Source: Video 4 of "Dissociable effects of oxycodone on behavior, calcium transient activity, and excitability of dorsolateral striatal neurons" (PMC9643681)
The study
The authors image calcium activity in striatal medium-sized spiny neurons, or in cortical pyramidal neurons, of freely moving mice with a head-mounted miniature microscope (UCLA Miniscope V3), before and after an injection of the opioid oxycodone (3 mg/kg, IP) or saline. They also film behaviour and study brain slices.

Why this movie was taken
It is the post-drug recording, 15 min after oxycodone, from an A2A-Cre mouse; Video 3 is the A2A-Cre recording before oxycodone. Cre-dependent (floxed) GCaMP6f, delivered by AAV, labels mainly indirect-pathway neurons; it brightens when calcium rises. Cell bodies and neuropil both fluoresce. Single greyscale view through a 1.8 mm GRIN lens over the dorsal striatum. The video is raw: no motion correction or background subtraction. Captured at 20 Hz, but many frames in this file are repeats, so the time per frame is uncertain. No clock or scale bar.

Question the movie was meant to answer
What calcium activity do indirect-pathway striatal neurons show 15 min after oxycodone, and how does it compare with before the drug?

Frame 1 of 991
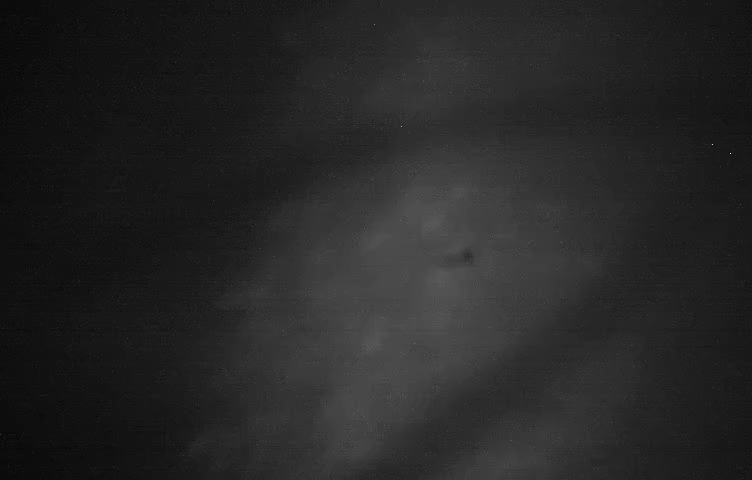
Indirect-pathway spiny neurons of the dorsal striatum sit here mostly near rest: the labelled tissue gives a dim, diffuse glow, with only a few faint, blurred, roughly soma-like patches clustered near its centre and no sharply bright cell. These GABAergic neurons express adenosine A2A and dopamine D2 receptors and project to the external globus pallidus. In other work, they rest at strongly negative potentials and fire only when cortical and thalamic glutamate inputs converge; spikes and dendritic depolarization then admit calcium, which GCaMP6f reports as brightening. The even glow probably combines resting indicator fluorescence in dendrites, axons and out-of-focus somata, while the broad dark bands are probably blood vessels absorbing light.

Oxycodone, given 15 minutes earlier, activates mu-opioid receptors. From other studies, these can dampen glutamate release onto spiny neurons, directly inhibit some of them, and disinhibit midbrain dopamine neurons; the extra dopamine would restrain indirect-pathway cells through D2 receptors. Fewer or smaller calcium transients are therefore a reasonable prediction, though drug-driven locomotion could recruit these cells instead. A single frame cannot distinguish drug-suppressed activity from an ordinary pause between transients, so the test is whether individual cells flash from here on, and how that compares with the pre-drug recording.

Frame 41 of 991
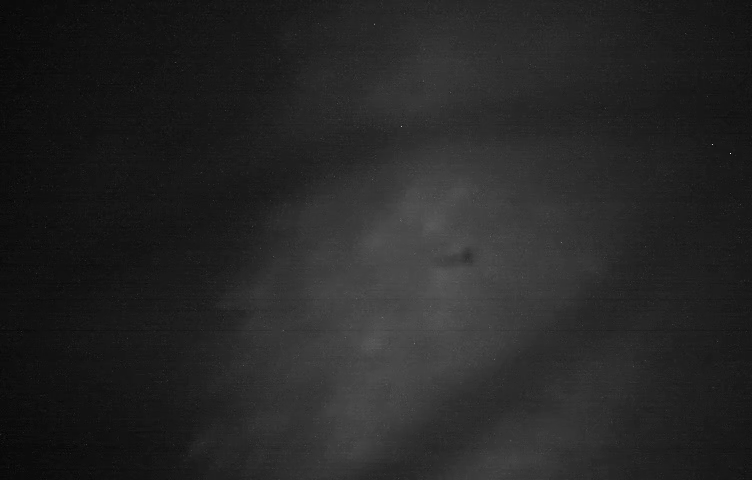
The labelled indirect-pathway neurons stay quiet through this stretch: no soma brightens and fades, and the same few faint patches hold nearly constant brightness and position. In other work, a GCaMP6f transient in a spiny neuron rises quickly and decays over several hundred milliseconds or longer. Patches this steady are therefore more likely resting indicator in blurred cell bodies than cells caught mid-burst. The diffuse glow also shows no clear surge, so there is no sign of synchronous dendritic or axonal activation in the neuropil.

This fits the predicted opioid and D2-receptor restraint, but it is weak evidence. Spiny neurons are normally silent for long periods, the stretch is probably only a couple of seconds or so, and small transients could be lost in the raw out-of-focus background.

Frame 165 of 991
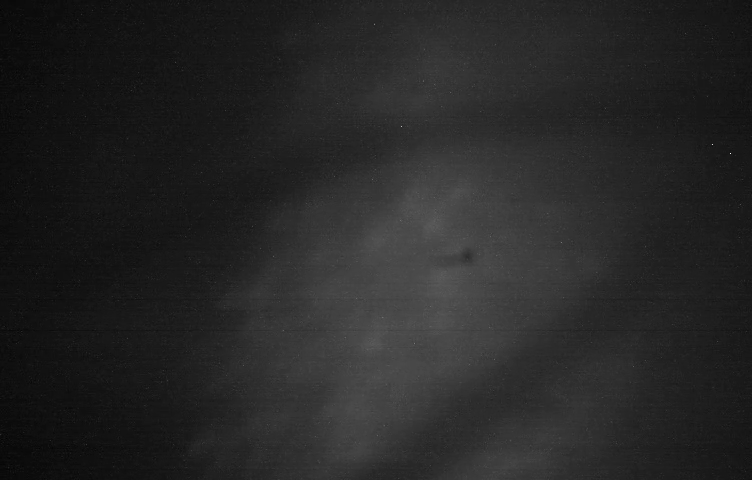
The indirect-pathway neurons remain largely quiet: none of the faint soma-like patches shows a distinct rise and decay, and the neuropil glow holds steady. At most, a blurred patch beside the small dark, probably vascular or debris-like mark looks marginally brighter than before. That difference is too small and diffuse to call a cell's calcium transient, and a slight tissue shift in this uncorrected recording could produce it.

The continued calm suggests that few labelled cells are receiving enough convergent excitation to fire bursts. Reduced glutamate release through opioid receptors, or stronger D2 signalling, would have this effect, but the animal may simply be still, since in other work spiny-neuron activity in dorsal striatum rises around movement. Brief or single-spike events could also go unnoticed here. The longer silence modestly strengthens the case for low activity, but does not by itself show that oxycodone caused it.

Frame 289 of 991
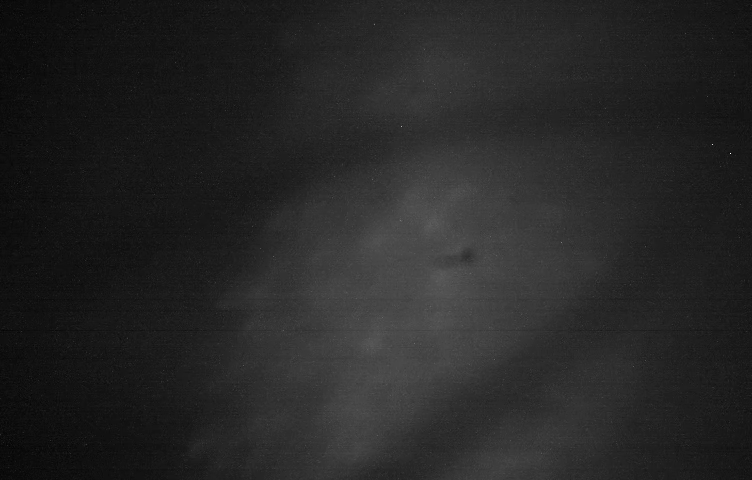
The indirect-pathway neurons show no clear change: no soma-like patch flashes and decays, and the neuropil glow neither surges nor sinks. The faint patches near the dark mark and the one deeper in the glowing region stay recognisable at almost the same contrast throughout. The marginal brightening suspected earlier therefore never grew into a transient and was probably just fluctuation or slight tissue movement.

Because the same patches stay in view, the quiet is not explained by the tissue drifting out of focus during this stretch. These cells probably hold calcium near baseline, without sustained bursts strong enough to stand out. The steady neuropil adds that no large shared wave of input is visibly depolarizing their dendrites. This remains compatible with opioid and D2-receptor restraint, but ordinary spiny-neuron silence, an inactive animal or weak signal from blurred cells would look the same without the pre-drug comparison.

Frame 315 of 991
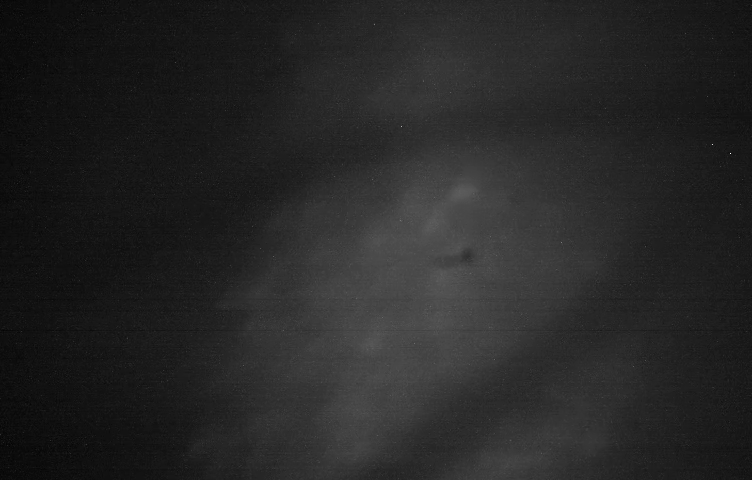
Several indirect-pathway elements now become active almost together, the first convincing calcium rise so far. A soma-sized patch across the diagonal dark band begins to brighten around frame 309. About four frames later the faint patch above the dark mark, flat until then, brightens steeply and ends the stretch about 15% above rest. In both, a burst of spikes opening voltage-gated calcium channels would probably produce so fast and local an onset, with several cortical and thalamic inputs arriving together as the likely trigger.

The neuropil joins in locally: a band of glow running from the cell above the mark past its resting neighbours brightens by roughly 2–4%, as expected if nearby dendrites or axons are also loading calcium, although scatter from the bright soma may add to it close by. The deeper patch stays flat and most of the field does not change, so this is a local, shared excitation and not a wave through the tissue. A small focal shift would not start two separate sites a few frames apart. Fifteen minutes after oxycodone, then, these cells are not fully silenced; whether such events are rarer or weaker than before the drug is still open.

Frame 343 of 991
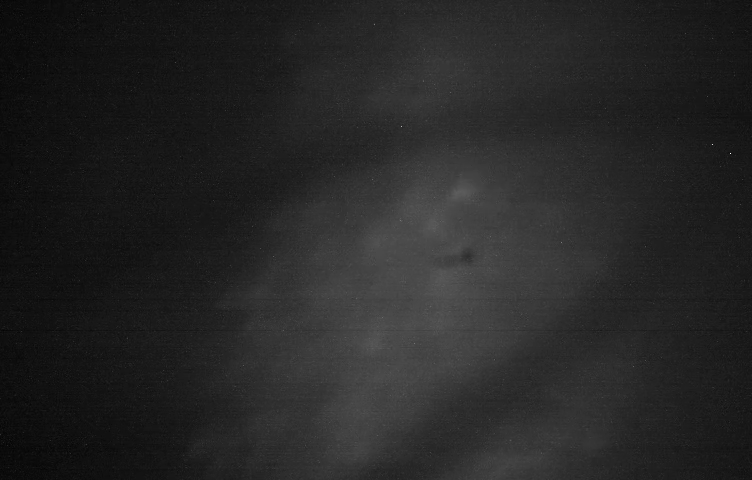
The two active indirect-pathway neurons peak together and begin to recover. The cell above the dark mark reaches about 45% above rest near frame 321, the one across the diagonal band about 20% above rest at nearly the same time, and a fainter patch beside the latter joins briefly at frame 323. Fast onset with slower decay is the signature expected when a short spike burst loads the soma with calcium, then pumps and exchangers clear it while GCaMP6f releases its bound calcium more slowly. At the end the brighter cell still holds about 40% of its peak signal and the other about half, so clearance is far from complete.

The neuropil between the cell above the mark and its resting neighbours also swells, to about 4–7% above rest near frame 320, but falls back by about 331–343, ahead of the somata. Thin dendrites or axons clear calcium quickly, which could explain this; a brief shared input that ended early would look the same. The deeper patch does not change, so a general focal shift cannot account for the rises. The parallel time courses make common drive to these cells probable, although one coincidence cannot prove it.

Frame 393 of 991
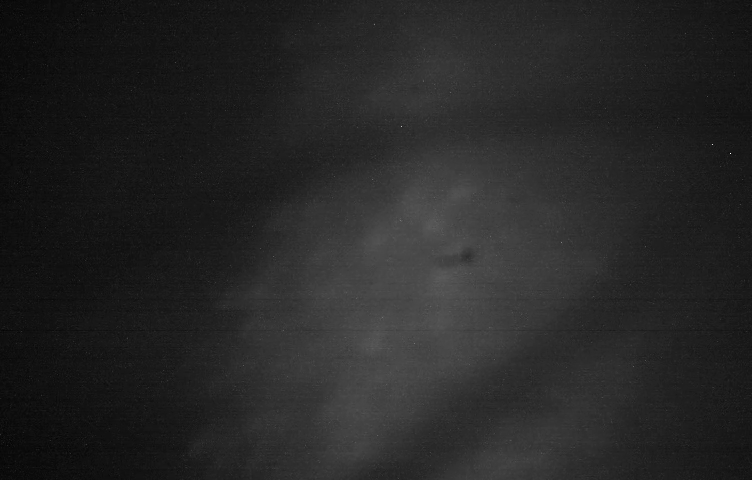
Both recently active indirect-pathway neurons keep clearing calcium. The cell above the dark mark dims steadily throughout, from about 40% of its peak signal to about 10%, and the cell across the diagonal band falls in parallel to a similar small remnant. The long tail probably combines calcium extrusion and uptake with slow indicator unbinding. A few late spikes could have prolonged it, but neither cell shows a second rise, and the uncertain frame timing prevents a test against GCaMP6f kinetics.

The resting patches nearby hold their contrast, as does the deeper patch, and the neuropil that swelled with the event stays near its resting level. The episode therefore recruited a small group once and did not spread or repeat. The population is quiet again, with one clear co-active episode so far after oxycodone; only the pre-drug recording can show whether that is unusually sparse.

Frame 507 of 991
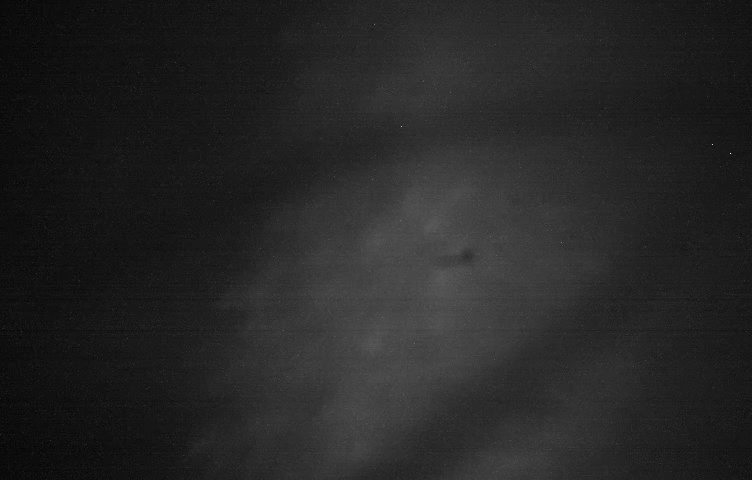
The indirect-pathway neurons return fully to rest after their co-active episode: the last tenth or so of the signal above the dark mark drains away by about frame 430, and no soma brightens abruptly afterwards. The other resting patches, including the deeper one, keep constant contrast. The slow end of the decay is what calcium clearance without further spiking should leave.

The glow of the main labelled region swells by about 1.5% around frames 425–440 and then subsides, without any cell flashing. Weak input to many dendrites could do this, but the tissue jolts slightly as the swelling begins and ends, so a small change in focus is at least as likely. In other work, active spiny neurons often fire in loosely clustered episodes around movement; no such cellular episode accompanies these jolts. Low excitatory drive would explain the quiet, whether from oxycodone or simply a resting animal.

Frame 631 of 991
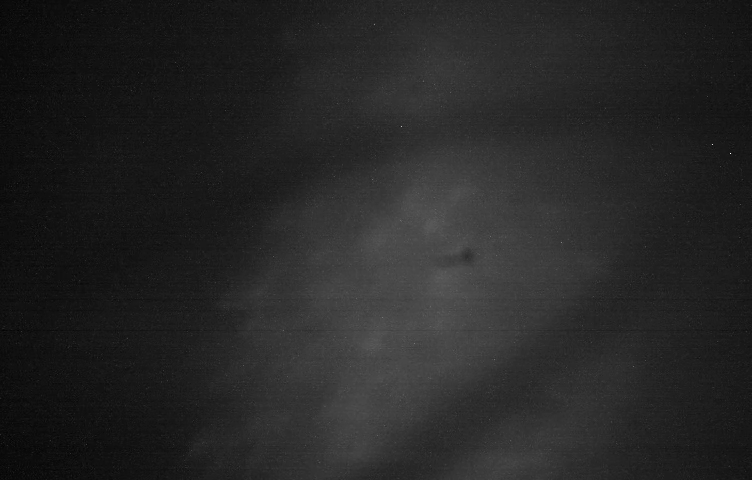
The indirect-pathway neurons remain largely quiet, and the cell above the dark mark does not fire again. The one possible exception is a faint soma-sized patch across the diagonal dark band, near its outer end, which lifts abruptly around frame 519 to a few per cent above rest, then weakens over the next 20–30 frames. An abrupt start with a slower fall at one spot is what one or a few spikes might give, and it sits apart from the cell that fired across the band earlier. It is close to the limit of detection, however, and the tissue shifts slightly around the same time.

The other resting patches hold the same contrast and the neuropil shows no surge; one empty frame near 567 is a recording dropout, not a change in the cells. Sparse firing fits reduced glutamate release or stronger D2 restraint after oxycodone, but it is also how spiny neurons behave in an undrugged, resting animal, and brief, small transients could be missed here.

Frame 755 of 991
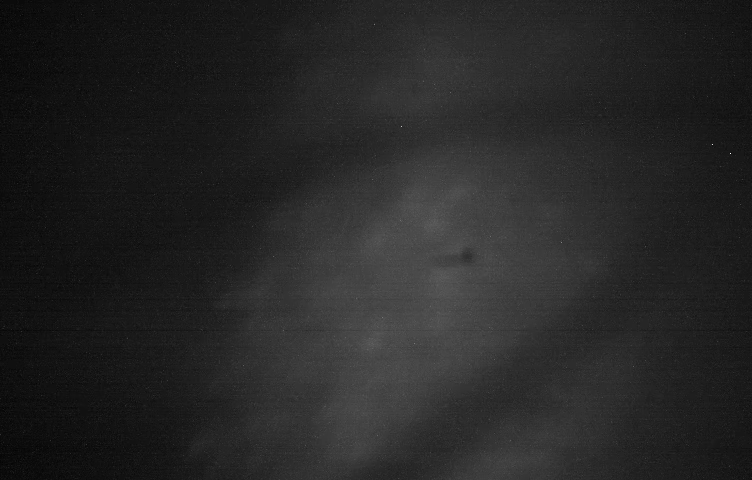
The indirect-pathway neurons stay at resting calcium. The cell that fired above the dark mark does not flare again, the resting patches and the deeper patch keep the same contrast throughout, and the neuropil varies by less than about 1%. Nothing here suggests either a cell firing or a weak input shared by several cells.

The dark mark may be debris on the optics, in which case its steadiness says little about tissue movement; the steady deeper patch is the better reference, and it too barely moves.

The lengthening pause means the earlier co-active episode has not been followed by sustained repeat firing or wider recruitment. Convergent excitation therefore probably remains rare in this field, as opioid-reduced glutamate release or stronger D2 signalling would predict. Ordinary spiny-neuron silence still fits equally well, particularly as such still tissue hints that the animal is moving little.

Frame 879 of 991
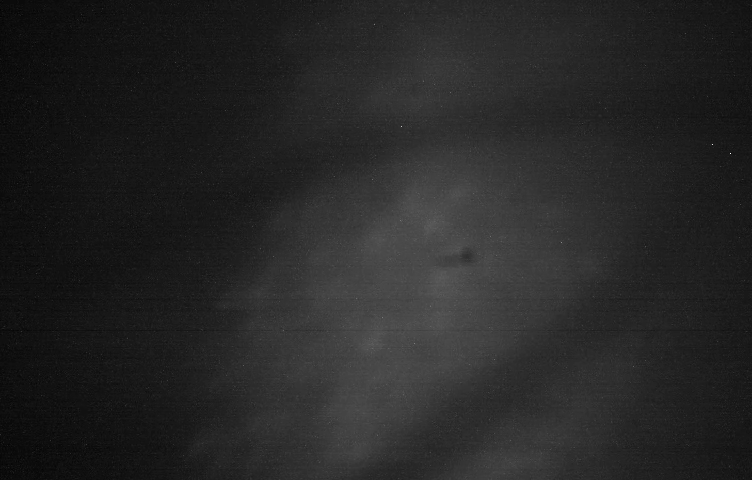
The indirect-pathway neurons remain at resting calcium: no soma flares, the cells that fired earlier stay silent, and the resting patches keep the same contrast from start to finish. The neuropil, where dendritic calcium should also show, stays within about half a per cent of its level for most of the stretch. This is the calmest period yet, in both the cells and the position of the tissue.

The cells are probably not getting enough convergent excitation to burst. The long quiet fits opioid-reduced glutamate release or D2 restraint, but the still tissue also suggests a resting animal, in which few spiny neurons would be expected to fire. Blurred somata and a bright out-of-focus background could still hide small transients, and the pre-drug rate remains the missing comparison.

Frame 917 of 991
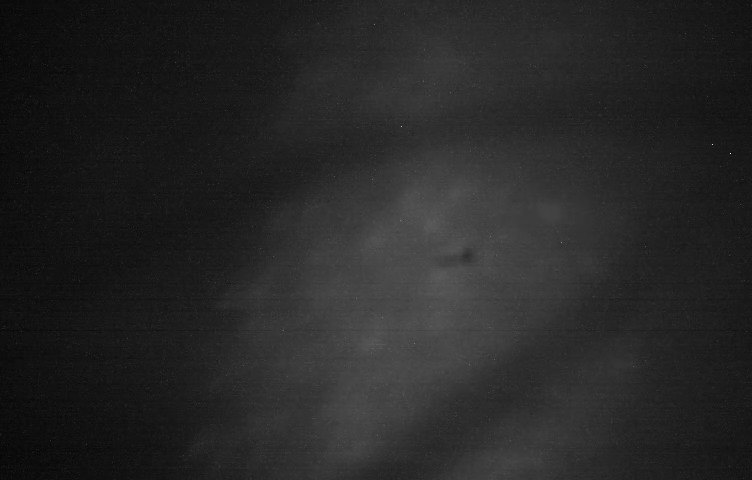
Two further indirect-pathway neurons begin to fire within a couple of frames of each other. A soma-sized patch emerges abruptly from frame 915 in previously featureless glow between the cluster of resting patches and the edge of the labelled region, and a weaker one rises with it across the diagonal dark band. The first cell's invisibility beforehand suggests low resting calcium, or a soma deep enough to be lost in the background until a spike burst loaded it with calcium. No decay has been seen yet.

The neuropil brightens at the same moment, by roughly 1–2% in the main labelled region and in the tissue beyond both dark bands, while the unlabelled margin hardly changes. A broad excitatory input reaching many dendrites, strong enough to fire only a few cells, would look like this. The tissue is displaced slightly just beforehand, which could mean that the animal moved; a small focal change may therefore add to the broad glow, though not to the compact patches. The cell that fired above the dark mark and the deeper patch do not flash. Firing after oxycodone remains sparse here but is not confined to one group of cells.

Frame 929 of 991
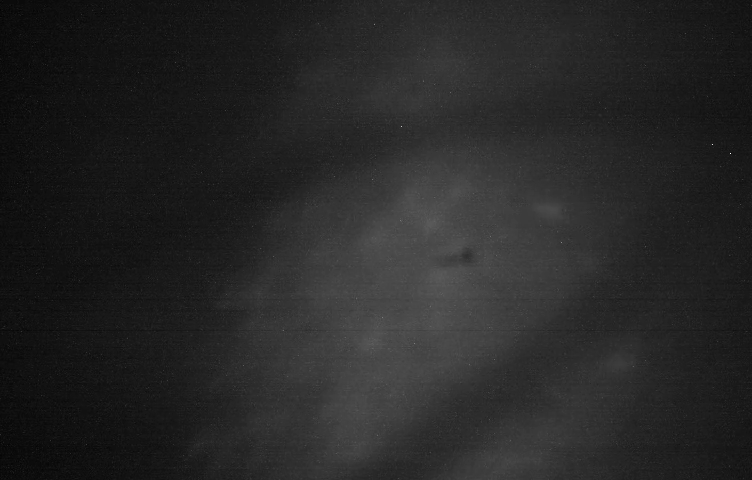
Two indirect-pathway neurons are now active together. The second cell keeps loading calcium to a plateau about 25–30% above rest around frames 923–927, and the cell across the dark band climbs in step to a similar fractional peak, then both start to dim. The neuropil stays raised with them, by about 2–3.5% in the main labelled region and beyond both dark bands, so the excitation reaches well past the two somata.

The second cell's patch is longer than wide throughout, and a dimmer lobe beside it peaks a little earlier and fades sooner, as if a proximal dendrite or an adjoining cell had been caught in the same input. No resting patch around the dark mark flashes as a cell. The pattern suggests a broad cortical or thalamic input that depolarizes many dendrites yet drives few cells to burst, perhaps around a movement, since the tissue is shifting slightly. A small focal change could contribute to the diffuse part. In other work, spiny-neuron co-activity probably reflects shared excitatory input [PMC12844889]. Oxycodone has therefore not abolished near-coincident firing here.

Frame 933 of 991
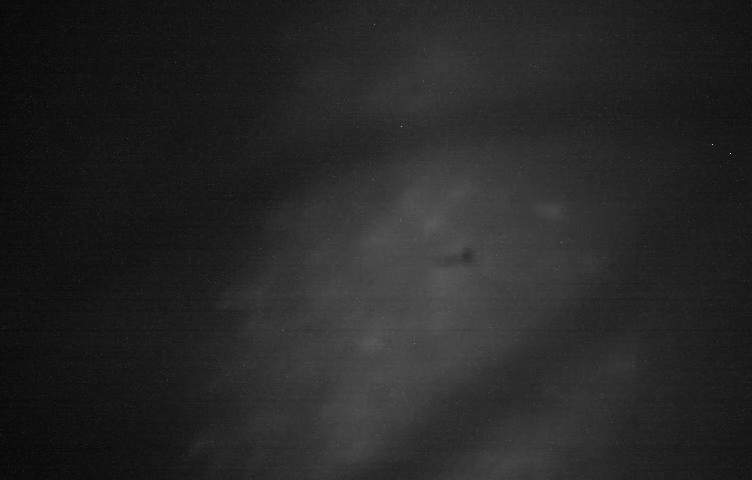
Both recently active indirect-pathway neurons are losing calcium, and the broad neuropil glow collapses with them. The second cell's elongated patch falls by about a quarter and remains clearly visible, while the cell across the dark band loses about half its remaining signal, mostly at the last step. The neuropil of the main region and of the tissue beyond the upper dark band drops almost to its resting level over the same frames. Extrusion and uptake of calcium, with slower release from GCaMP6f in the somata, would explain the fading, and thin dendrites probably clear first.

The near-simultaneous fall strengthens the idea that cells and neuropil shared a brief excitatory input that has now ended. The sharp last step coincides with a small jolt of the tissue, so a focal change probably exaggerated it. The deeper patch and the patches near the dark mark persist, so general dimming is unlikely. The elongated patch dims as a whole, which does not settle whether it is one cell with its dendrite or two neighbours.

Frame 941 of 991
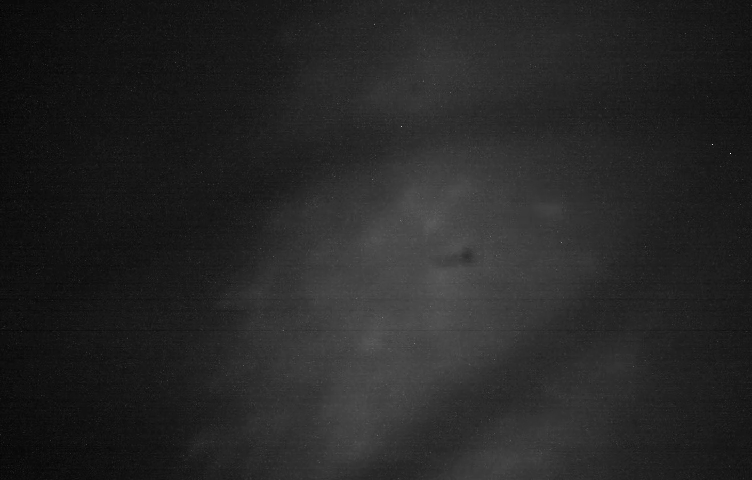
Both recently active indirect-pathway neurons keep returning toward resting calcium, with no sign of renewed firing. The second cell's elongated patch still holds about half its peak signal at the end, while the cell across the dark band is down to about 30% and hard to pick out from the glow. Continued extrusion and uptake of calcium, with slow unbinding from GCaMP6f, would produce this tail. The two peaked almost together, so the second cell's longer persistence more probably reflects a larger calcium load or slower clearance than later firing, although differences in depth and indicator level could do the same.

The elongated patch still fits either a soma with its dendrite or two neighbours. The broad neuropil glow has gone from most of the field by mid-stretch, well ahead of the somata, and no other cell takes over. The shared input, if there was one, was therefore probably brief and brought few cells to burst.

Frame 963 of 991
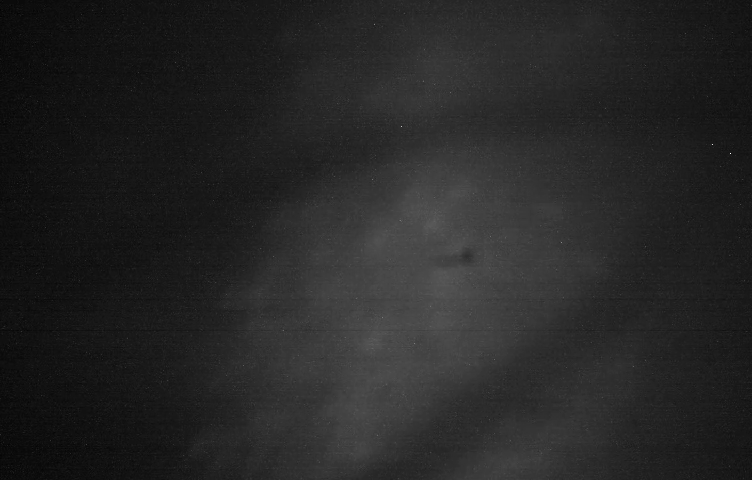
The second indirect-pathway neuron continues its return to resting calcium: its elongated patch fades steadily through this stretch, from about half to about one-sixth of its peak signal, and ends as a trace barely separable from the glow. A smooth fall with no renewed rise is what clearance after the end of firing should produce. The cell across the dark band loses its last clear signal by about frame 951.

The deeper patch and those above the dark mark keep their contrast meanwhile, although the tissue drifts by about a pixel and then snaps back near the end, with the dark bands deepening slightly. That movement probably accounts for small changes in the diffuse glow; the animal may be moving, but nothing here reports behaviour directly. The streak disappears along its whole length, which still leaves a soma with its dendrite or two co-active neighbours possible. No other cell takes over. The near-coincident episode therefore seems to have ended without recruiting others, leaving visible activity after oxycodone sparse and brief, though whether the drug made it so still depends on the pre-drug recording.

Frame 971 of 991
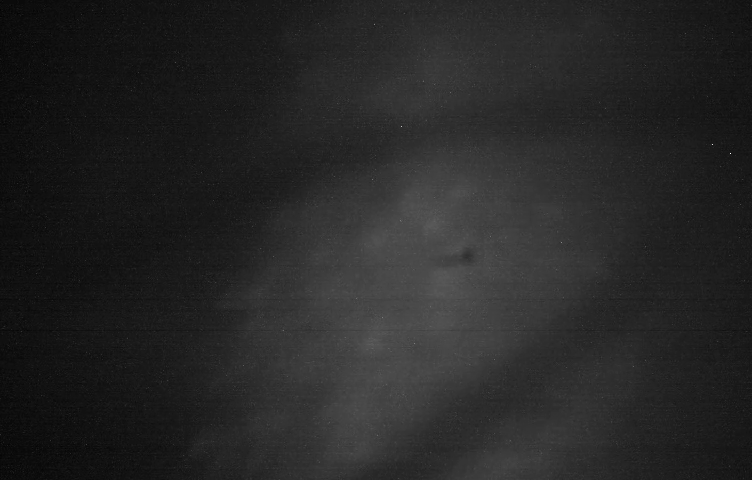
The indirect-pathway neurons settle back to rest: the second cell's elongated trace, still just separable from the glow at the start, merges almost entirely with it by the end and does not flare again. Its calcium is probably close to baseline, so any spikes it now fires are too few to show. Because the deeper patch and those near the dark mark keep roughly the same contrast, this last fading is better explained by calcium clearance than by a loss of focus, although so faint a trace is close to the noise.

The cell across the dark band stays silent and no new soma brightens. The neuropil creeps up by about 1% in every labelled region after the tissue's jolt; this may be weak new input to dendrites or simply refocusing, and it is too small to separate the two. The near-coincident episode leaves no visible firing behind it, as expected if a brief excitatory input ended and the cells returned to their strongly negative resting potential. That return to silence is ordinary for spiny neurons and is not in itself evidence of an oxycodone effect.

